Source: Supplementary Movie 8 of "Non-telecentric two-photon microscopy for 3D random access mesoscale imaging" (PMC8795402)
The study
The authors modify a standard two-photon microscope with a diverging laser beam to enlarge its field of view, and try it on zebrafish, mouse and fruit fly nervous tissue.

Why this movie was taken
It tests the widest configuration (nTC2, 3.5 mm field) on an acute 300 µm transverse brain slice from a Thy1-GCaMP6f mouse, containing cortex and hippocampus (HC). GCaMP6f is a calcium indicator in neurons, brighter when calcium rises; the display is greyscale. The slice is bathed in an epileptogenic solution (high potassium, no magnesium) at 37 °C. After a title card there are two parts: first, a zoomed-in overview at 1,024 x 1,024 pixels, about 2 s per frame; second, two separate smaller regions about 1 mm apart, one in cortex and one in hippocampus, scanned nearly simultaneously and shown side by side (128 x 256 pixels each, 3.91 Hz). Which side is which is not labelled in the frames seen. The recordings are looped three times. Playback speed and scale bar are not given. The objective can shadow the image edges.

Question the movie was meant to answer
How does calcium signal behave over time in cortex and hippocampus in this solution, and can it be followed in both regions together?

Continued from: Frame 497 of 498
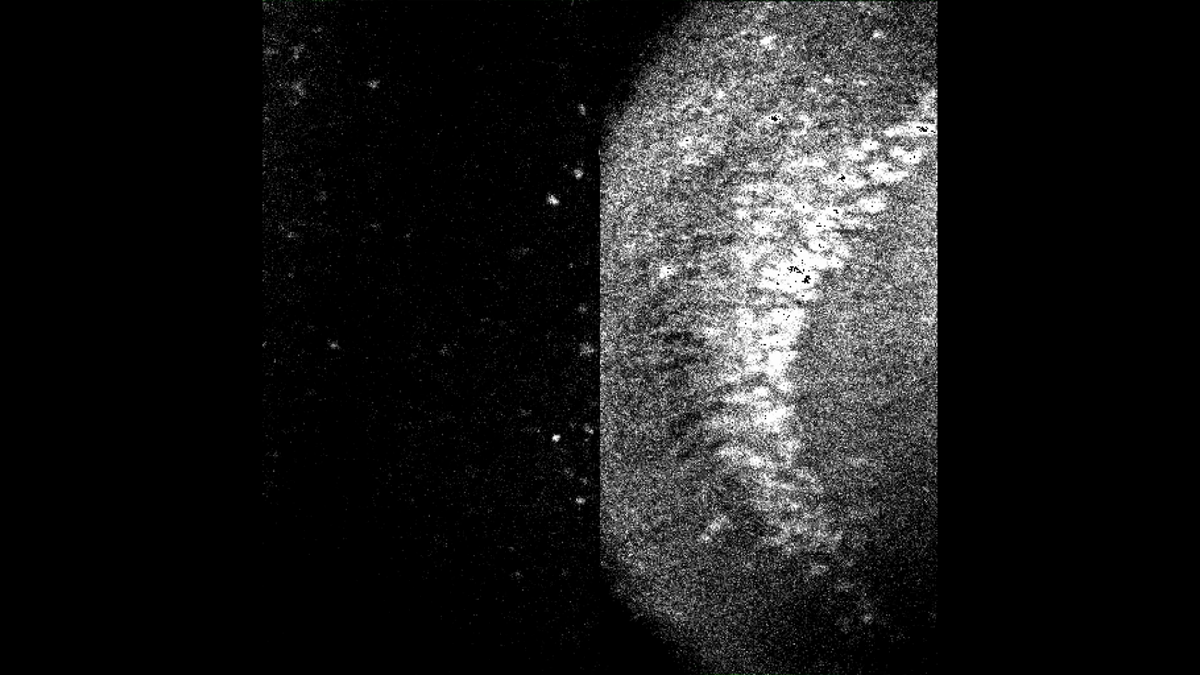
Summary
The slice keeps cortical and hippocampal pyramidal-cell networks alive, with recurrent excitation held back by inhibition. High potassium depolarises these neurons, and removing magnesium unblocks NMDA receptors. Both regions produce brief calcium bursts. In the overview (91–327, one recording shown three times), CA3 and CA1's edge brighten together near frames 99, 115 and 125, deep cortex near 133, 151 and 157, and CA1's dendrites near 137. CA1's bright patch and its border with CA3 are fixed, and no spreading-depolarisation front appears.

The paired scans (328–498) are 29 images shown three times, about 7.4 s at 3.91 Hz, each image held for two movie frames. CA1 bursts at 337, 367–370 and 383, roughly 4 s and 2 s apart. Cortex bursts once, at 343, about 0.8 s after the first hippocampal burst. Its neuropil clears within about 0.8 s and most cell bodies about a second later. All later bursts (from 394) are replays.

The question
Largely answered. Calcium can be followed in both regions together: each makes transient, sub-second to second-long population rises, not a sustained seizure or a depolarisation wave. Cortex is silent during the second and third CA1 bursts, and CA1 is at baseline during the cortical burst, so the regions can discharge separately. The single hippocampus-then-cortex pair (337, 343) is far slower than the 60–70 ms lag seen when hippocampus paces neocortex in other zero-magnesium slices (PMC6441889), but one pair cannot establish independence. Too few events exist for a rhythm. The overview averages neighbouring 2 s scans and lights only the part scanned during a burst, so it undercounts and cannot order events. Saturation hides CA1's core. Without a control bath, the solution's effect is untested.

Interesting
First, cortical neuropil peaks one image before the cell bodies and clears sooner (343–355). Fine processes probably extrude calcium faster; greater surface for volume helps explain faster decay in spines than in dendrites (PMC2034355). I am confident of the order, not its cause. Patch recording during imaging, with sparse labelling to separate dendrites from cell bodies, would test it.

Second, the first two CA1 bursts are strongest in cell bodies and apical dendrites at the end probably nearest CA3 (337, 369). In low-magnesium slices such discharges begin in CA3 and spread to CA1 (PMC3960561), so Schaffer-collateral drive is likely, though CA3 is outside the paired strip and label saturation is uneven. My confidence is moderate. The earlier basal brightening (367, 383) is probably a scan effect. Faster line scans across the layers, and cutting CA1 from CA3, would test this.

Third, signal is strong in CA1 and the adjoining dentate tip but weak in CA3, with a mosaic border that persists through every burst (91–327). Transgene expression is the likely explanation. I am fairly confident. GFP immunostaining would measure indicator amount, and lifetime imaging would separate it from calcium.

